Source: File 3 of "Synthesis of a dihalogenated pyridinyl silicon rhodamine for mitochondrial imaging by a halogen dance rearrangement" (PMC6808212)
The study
The authors make a new near-infrared silicon rhodamine dye (dye 15), intended for imaging mitochondria in living human cells and as a precursor of a PET tracer, and test its optical properties, its staining and its effect on cells.

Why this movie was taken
It is part of the toxicity test. According to its caption, U2OS cells (human bone osteosarcoma line) were incubated with 1 µM dye 15 for 1 h, washed with dye-free medium, then filmed; other movies show untreated controls. The supplement numbers the movies differently and would make the third one a control, and no label in the frames settles this, so the treatment is not fully certain. Imaging is label-free, in a holographic incubator microscope (HoloMonitor M4), one field drawn as a tilted 3D surface. Colour is height, not fluorescence: teal 0 µm, through black and grey to white (about 7 µm) and red (12 µm). One image every 30 min, 30 frames, 14.5 h in all. The bar at the top spans 300 µm.

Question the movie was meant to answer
How do the cells behave and proliferate over the hours after exposure to the dye?

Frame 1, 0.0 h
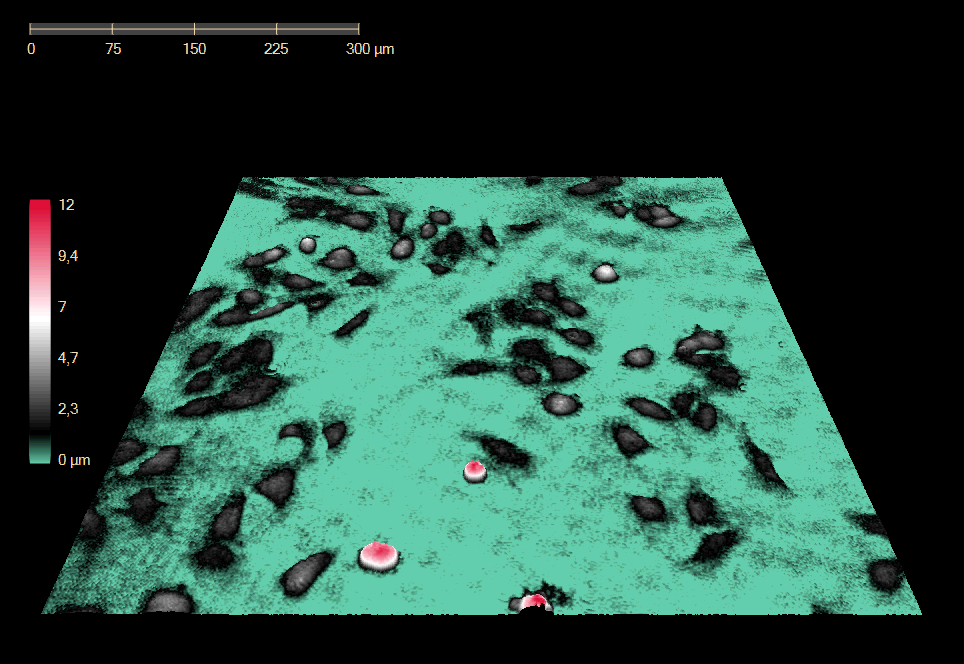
These are U2OS osteosarcoma cells growing as a sparse adherent layer. Most are spread and healthy-looking: spindle-shaped or polygonal bodies only about 2-4 µm high, thickest in the middle, probably over the nucleus. Such flatness normally depends on integrin adhesions and actin stress fibres pulling against the substrate; the thinnest lamellae probably fall near the detection floor. The cells sit in loose groups with plenty of bare substrate, so crowding should not yet limit migration or division.

Three cells stand out as compact domes: two reach about 11 µm and a paler one at the back about 7 µm. In cultured cells generally, entry into mitosis loosens adhesions and tightens the actomyosin cortex, rounding the cell, but dying or poorly attached cells round up too. The broad dome near the front may be mitotic, yet it holds nearly twice the volume of the smaller dome beside a spread cell, so it could be an unusually large cell, perhaps polyploid, or more than one cell. Splitting into daughters that respread would settle each case. A fourth tall body, at the front edge, is ragged and partly out of view, and is the least healthy-looking.

If these cells received dye 15, a mitochondrial dye, toxicity could impair respiration and ATP supply, slowing division or causing death. U2OS typically double in a little over a day, so a healthy culture should show many divisions in 14.5 h. One frame shows no obvious mass toxicity, but cannot reveal rates, and the treatment itself is not certain.

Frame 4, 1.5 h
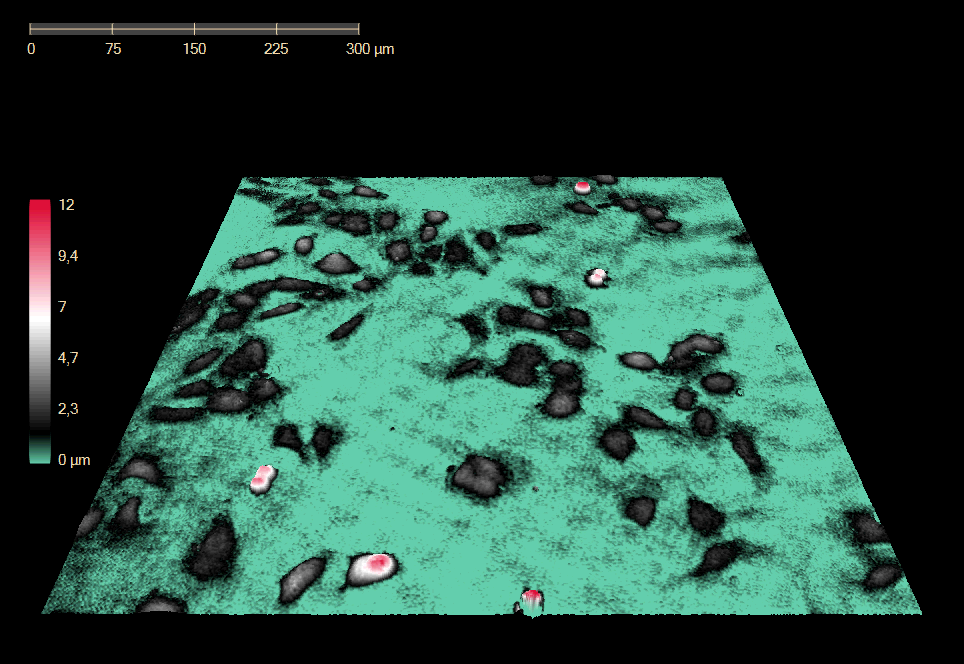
The culture is actively dividing. The small dome beside a spread cell was mitotic: by 0.5 h it has stretched into a two-peaked body, and by 1.0 h two daughters have flattened to roughly 2-4 µm against their neighbour. The pale dome farther back rises to about 12 µm, splits into two lobes by 1.0 h and starts to lower by 1.5 h. Near the left front, a spread cell rounds up and becomes two-lobed within about an hour, and another cell rounds at the far edge.

Such pinching normally comes from an actomyosin ring closing between separated chromosomes; daughters then rebuild adhesions and respread. This speed suggests spindle, cortex and energy supply are working, so if dye was given, it is not blocking division outright.

The broad front dome has not split. It has begun to spread around its rim but is still about 11 µm tall after 1.5 h, longer than its neighbours take to divide; delayed mitosis in an oversized cell, exit without division or poor adhesion all remain possible. The ragged body at the front edge stays tall and changes outline at every image, as a blebbing or poorly attached cell might, though its height map breaks up there and the cell is partly out of view.

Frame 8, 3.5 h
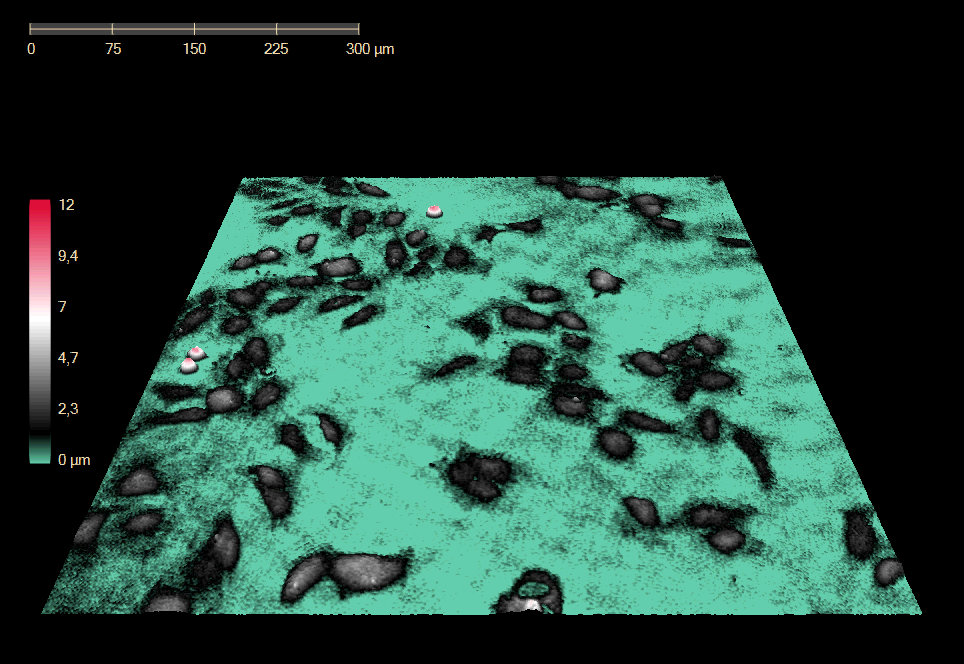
The culture keeps dividing, and most divisions run quickly from rounding to respreading. The two-lobed left-front cell becomes a dumbbell at 2.0 h, and its daughters then settle flat side by side. The far-edge cell pinches at 2.0 h and flattens by 2.5 h. A cell in the right-hand group rounds at 2.0 h, shows two peaks at 2.5 h and has merged into the flat cluster by 3.0 h. At the left edge, a spindle cell thickens at 3.0 h and is two tall domes at 3.5 h. Another cell at the back is newly rounded.

The broad front dome instead sinks from about 10 µm at 2.0 h to 3-5 µm and spreads as one wide body beside its neighbour, with no cleavage seen. Late attachment, exit from mitosis without cytokinesis, or daughters too closely pressed to tell apart all fit; nuclei are not resolved.

The pale back dome's two lobes have closed up into one compact body that sinks to about 5 µm and puts out small pointed edges. The daughters are probably tightly apposed while they respread, though furrow regression would look the same. The ragged front-edge body also lowers, into a crescent around an open patch, which fits a cell spreading again better than one dying. Mass rounding or loss is absent, arguing against strong early toxicity if dye was given.

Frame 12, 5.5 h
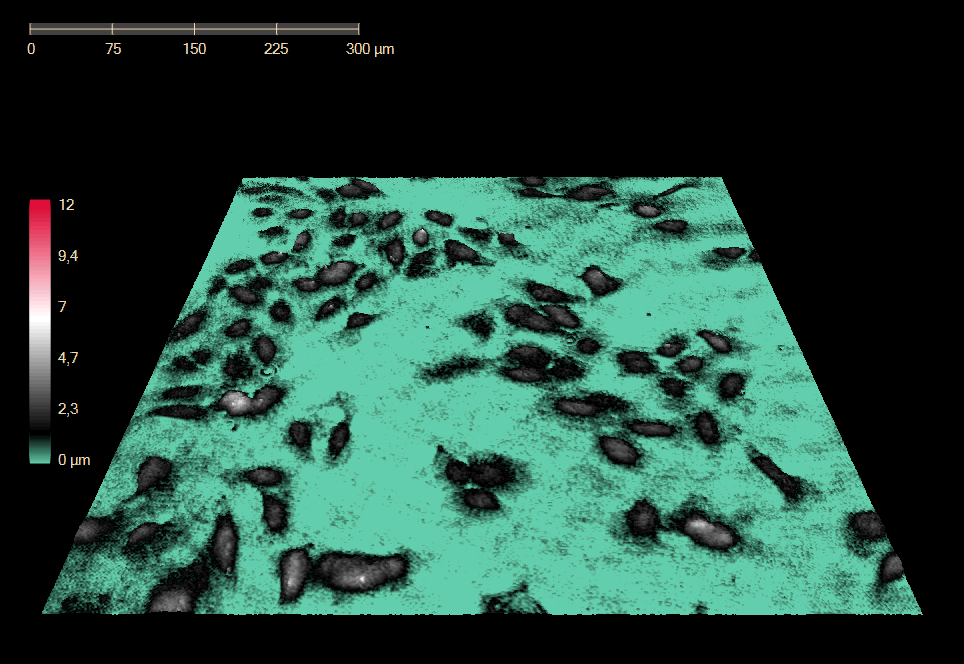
Mitosis is still running on schedule. The left-edge pair has flattened into two low daughters by 4.0 h. The single rounded cell at the back becomes two-lobed at 4.0 h and settles by 4.5 h. A neighbour nearer the middle rounds at 4.0 h, is a tall pair at 4.5 h and is largely flat by 5.0 h. A cell in the central group rounds at 4.5 h, shows two lobes at 5.0 h and has respread by 5.5 h.

The large cell in the left group rounds by 4.0 h, remains one dome at 4.5 h and shows two peaks at 5.0 h. The longer single-dome stage probably covers chromosome alignment, before anaphase and the furrow. By 5.5 h it has sunk to about 5 µm, its daughters not clearly resolved.

Between divisions, cells in the right-hand and front clusters move apart, so traction and adhesion turnover also work. The wide front body remains undivided, which keeps both failed cytokinesis and tightly pressed daughters possible. The front-edge body loses its tall core and thins to a faint outline, so it has either flattened or moved out of view; its fate is unknown. Overall there is no sign of strong toxicity.

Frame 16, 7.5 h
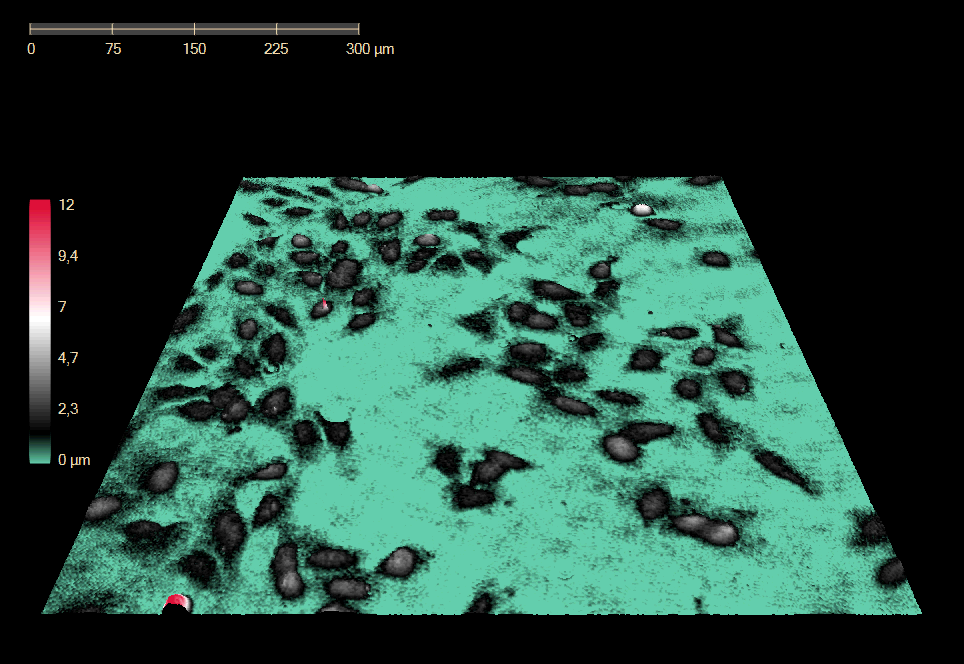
The cells keep dividing, and the clearest case completes mitosis in about an hour. The largest cell of the central trio is flat at 6.0 h, a compact dome near 12 µm at 6.5 h, two joined lobes at 7.0 h and low again beside its neighbours at 7.5 h. Fast rounding and recovery fit cortical tension rising at mitotic entry, then falling as adhesions re-form. At the back edge a cell rounds by 6.0 h, is a pair at 7.0 h and has settled by 7.5 h. The left-front edge cell has stayed tall since 6.5 h, partly out of view; a cell at the back right is newly rounded.

Two earlier puzzles now resolve. The pale back body comes apart into two cells by 6.5 h without rounding again, so its furrow had held and its daughters were only pressed together. The wide front body develops seams at 6.0 h and is three separate cells by 7.5 h, while its original neighbour stays distinct. As all three come from one dome of nearly twice the usual mitotic volume, a three-way division of a large, perhaps polyploid, cell is a likely reading; a rounded clump of cells is the alternative. Elsewhere, tripolar mitosis arises spontaneously and is the commonest multipolar form [PMC13325660], and it has been recorded in cultured human lines including cancer cells [PMC10551030].

One cell's narrow, flickering spike is probably a phase-reconstruction error, not rounding. No sustained loss of cells suggests toxicity.

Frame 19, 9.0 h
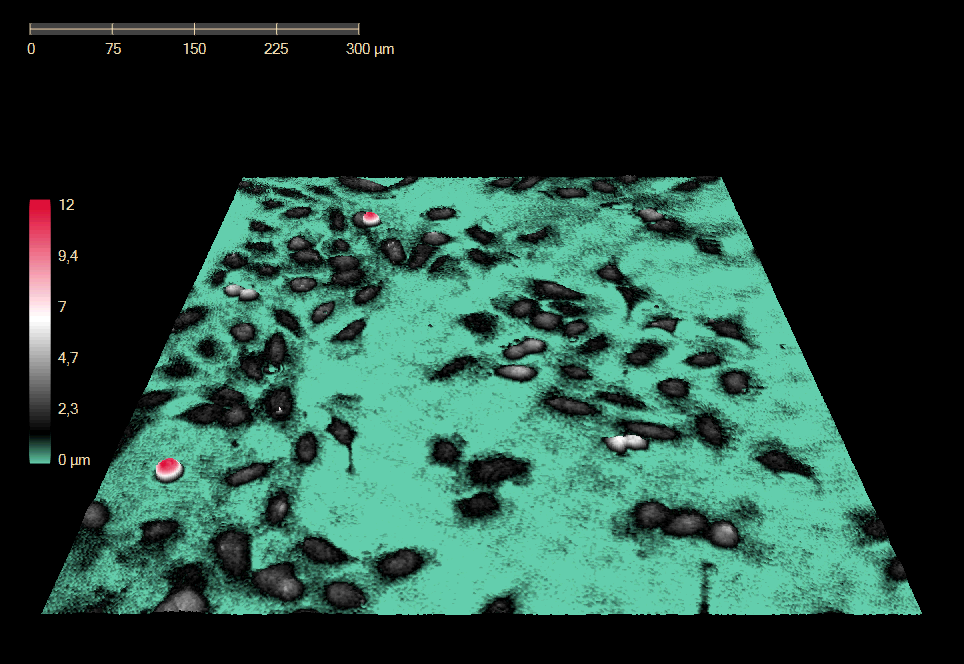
Division has continued across the culture, with cells now caught at every stage. A cell in the central group becomes a tall dome at 8.0 h, two separate domes at 8.5 h and a low, still-joined pair at 9.0 h. A thick cell in the right-hand group rounds more gradually, reaching about 12 µm at 8.5 h before becoming two-lobed. In the left group, one cell goes from flat at 8.0 h to a single dome at 8.5 h and a pair at 9.0 h. Another first draws in one margin, leaving a concave edge, then is fully rounded at 9.0 h, fitting adhesion release before the cortex tightens. A further cell has rounded at the back.

The left-front edge cell has flattened since 8.0 h, so it was not dying in place, but its cleavage stays unseen. At the gap's edge a cell narrows to a thin process, probably a retracting tail.

Repeated recovery from rounding argues against mitotic arrest or strong toxicity, if dye was given.

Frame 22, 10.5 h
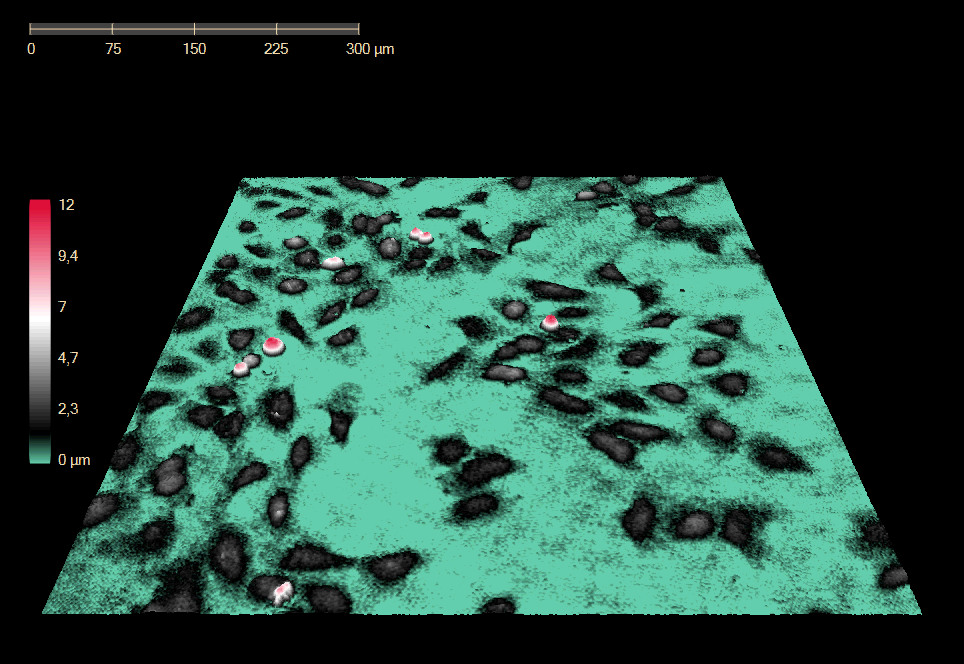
The cells keep entering and completing mitosis, so proliferation shows no sign of fading ten hours in. The fully rounded left-hand cell cleaves by 9.5 h, its daughters sit as one compact body of about 7 µm at 10.0 h, and by 10.5 h they have spread low with a faint crease between them. Daughters pressed together this way pass for one cell for a while, as the pale back pair did before it came apart.

Nearby, a cell rounds at 10.0 h with a thin strand still reaching to the substrate, probably a retraction fibre, and is two daughters at 10.5 h. One is lower, perhaps because it is re-adhering sooner. Its neighbour then rounds. Two back cells also divide in turn. In the central group one cell rounds at 9.5 h and is already an oblong, lowering body at 10.0 h, while another stays a single dome from 9.5 h to 10.5 h, not yet long enough to call arrest.

The gap-edge cell's thin process is gone by 9.5 h, supporting tail retraction. At the front, a jagged peak appears at 10.5 h on one end of a cell that is otherwise still low; blebbing, dying or a phase error are all possible.

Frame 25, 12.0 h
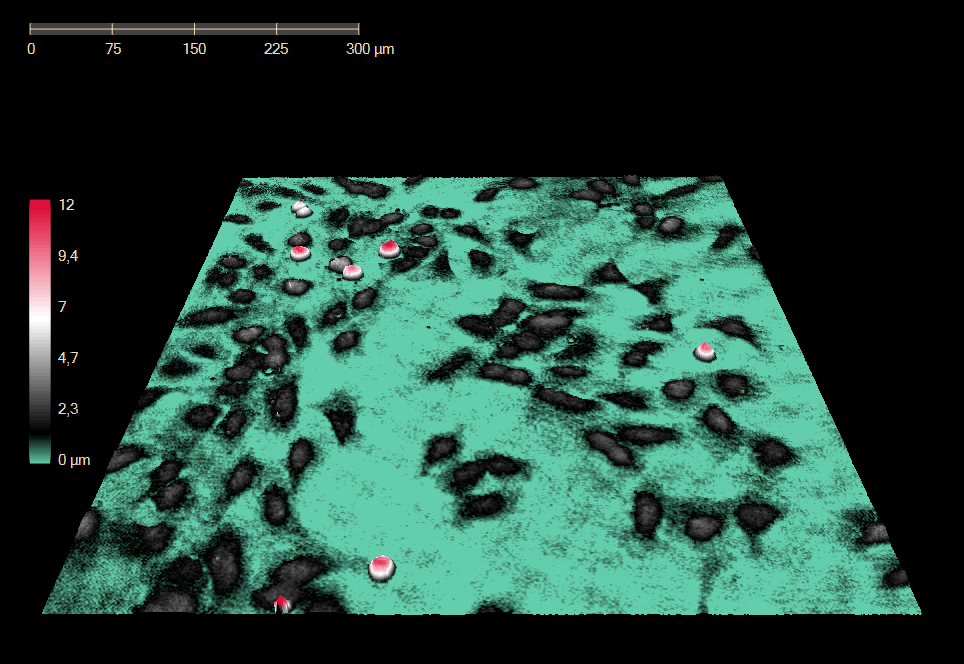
The culture is still dividing at 12 h, and new cells keep entering mitosis. The rounded left-hand cell cleaves into two domes by 11.0 h, and its daughters flatten by 11.5 h. In the central group, the cell I left as a possible arrest stays round until 11.0 h, then sinks into a broad, low body by 11.5 h that carries a faint notch at 12.0 h. It has therefore left the rounded state after about 1.5-2 h, and the notch hints at two daughters, although no furrow was caught. Its neighbour rounds at 11.0 h and has become a low, probably two-celled body by 12.0 h.

The front spread cell shows the entry sequence best: its process toward a neighbour disappears by 11.5 h, and by 12.0 h it is a tall dome, as expected when adhesions are released before cortical rounding. Several back cells and one right-hand cell also round, and a back pair is cleaving.

The jagged front peak persists for 1.5 h, but the cell around it stays low and spread. A dying or blebbing cell would be expected to draw in its margins, so a phase error is the likelier reading. It does not indicate toxicity.

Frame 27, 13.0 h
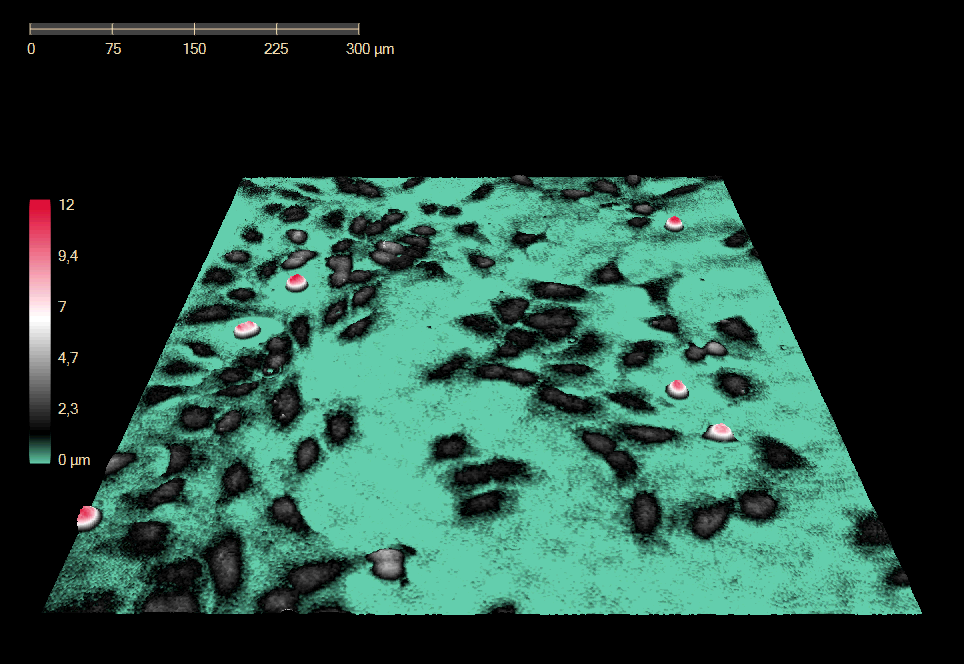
The cells are dividing more often than in the first hours: about a dozen round up between 12.0 and 13.0 h, against one or two in most earlier images, and one set finishes mitosis as another enters. The tall front dome splits into two domes by 12.5 h, and by 13.0 h its daughters sit as one body of about 5 µm with pointed corners, probably new adhesion sites pulling the edge outward. Three rounded back cells also become pairs at 12.5 h and are low again at 13.0 h. The right-hand cell holds its dome half an hour longer, then yields two small, already low daughters, so cleavage and most of the flattening can fall within a single interval.

A second right-hand cell rounds by 12.5 h, and at least five more have rounded by 13.0 h. Two on the left were already thickening beforehand, and bare substrate now surrounds them, fitting lamella withdrawal at mitotic entry.

The jagged front peak shrinks and is gone by 13.0 h, leaving a low, spread cell at that spot, which supports a phase error rather than death. Nothing suggests general toxicity.

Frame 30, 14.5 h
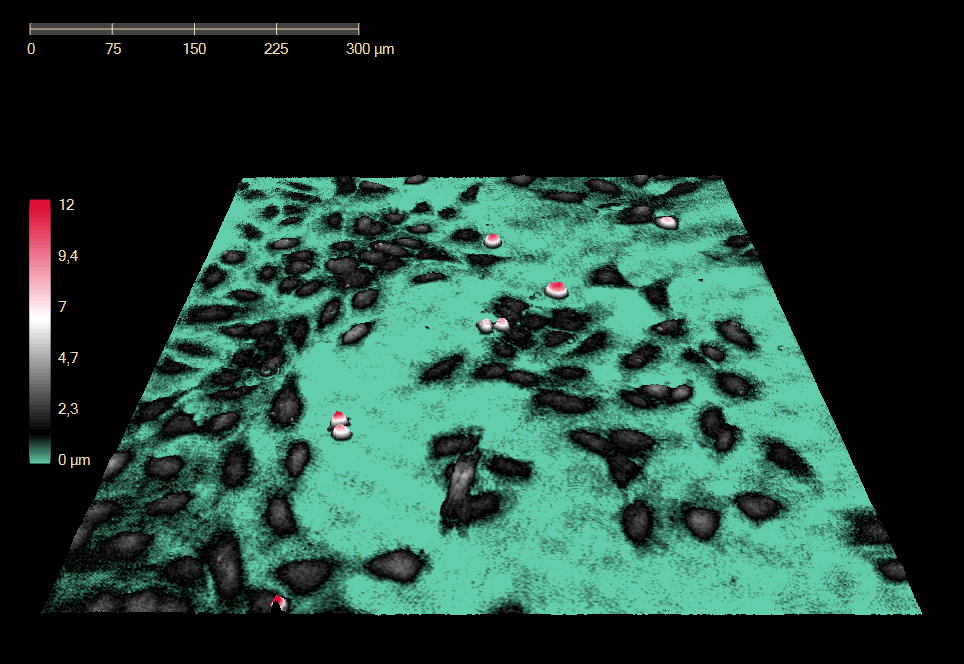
The culture is still dividing as the record ends, and the field now holds roughly 120 resolvable cell bodies against about 88 in the first 1.5 h. The cell at the edge of the gap is flat at 13.5 h, a lone dome on bare substrate at 14.0 h and two touching daughters at 14.5 h. The two left-group domes cleave by 13.5 h and respread by 14.0 h. One right-hand cell stays a single dome until 13.5 h, then cleaves at 14.0 h and flattens, so its longer wait, perhaps for chromosome alignment, ended in division. A central cell also divides, and two more have just rounded. The central cell that had been slow to leave its dome has now resolved among its neighbours into what look like two cells, so it too probably divided.

The slowest case is a back-right cell, a single dome from 13.0 to 14.0 h that is only lower and longer at 14.5 h, with no furrow yet. The earlier front pair remains one low body, so apposed daughters or furrow regression are both possible. The front-edge spike is back, favouring a recurrent phase error. A ridged streak across the front cluster appears only at 14.5 h and cannot be interpreted.

If dye was given, strong toxicity is unlikely; a modest slowing would need a matched control to detect.

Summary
The U2OS cells form a sparse adherent layer that keeps dividing. At 0.0 h most are flat, about 2-4 µm high. A cell entering mitosis loses its spread margins and rises into a dome near 9-12 µm. It then splits into two lobes, and the daughters usually flatten within 1-2 h of rounding. From other work, this reflects adhesion release [PMC9106588] and cortical tension [PMC3763371], then an actomyosin furrow and renewed adhesion; none of those molecules is visible here.

Divisions began within the first hour and recurred throughout. A left-edge pair is separating at 3.5 h, central and right-hand pairs are visible at 9.0 h, and a front cell rounded at 12.0 h divides by 12.5 h. About a dozen cells rounded between 12.0 and 13.0 h, and at 14.5 h more are paired or rounding. Resolvable cell bodies rise from about 88 to 120, and the left and back become visibly more crowded. Between divisions, cells shift, separate and retract processes. The early broad front dome flattened without visible cleavage but had become three separate cells by 7.5 h. A few outcomes stayed unclear: a ragged body at the front edge faded from view by about 7 h, and a recurrent front-edge spike is probably a phase error.

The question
The cells remain spread, motile and proliferative for 14.5 h: division runs from the first hour to the last, and nearly all followed rounded cells recover. The rise of about 1.37-fold implies a doubling in very roughly 29 h, allowing for cells crossing the edges and pairs counted as one. I saw no mass rounding or detachment. A few cells stayed round for 1-2 h or more, and most of those then respread or divided.

The treatment label is uncertain, so this could itself be a control. The study's three companion films, which include both treated and untreated cells, help: counted the same way, they rise 1.30- to 1.40-fold, and in all four films more than four in five rounded bodies stay tall for no more than two consecutive images. Whichever label is right, this culture shows no gross slowing or mitotic delay, so strong acute toxicity is unlikely. Four single fields cannot exclude modest slowing, mitochondrial stress or later death.

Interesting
1. The cells leave the central gap largely open from 0.0 to 14.5 h, although neighbouring groups grow denser. Division may outpace dispersal, or cell contacts may hold families together. I am confident of the gap but not of its cause. Cell tracking, with cadherin blockade or patterned substrates, would test this.

2. Daughters can stay pressed together for hours and pass for one cell. The isolated pale back cell was clearly two-lobed at 1.0-1.5 h, one body from 2.0 to 6.0 h, and two cells from 6.5 h; I am confident of this sequence. The broad front dome, of nearly twice the usual mitotic volume and round for at least 2 h, gave three cells the same way. I think it was a three-way division of a large, perhaps polyploid, cell, but a clump of cells is possible. Such divisions arise spontaneously, at about 1-2% in one mammary line [PMC13325660], and this cell was already round when filming began, so one case does not point to the dye. A nuclear and membrane label would settle it.

3. Rounding was sparse early and commoner late, with a cluster near 12-13 h. A late rise in the rounded fraction also appears in two of the companion films but not the third. This could reflect recovery from washing and handling, partial synchrony, or chance. I am unsure. Mitotic counts in replicate treated, wash-only and undisturbed fields, with a FUCCI reporter and H2B imaged every few minutes, would separate these.

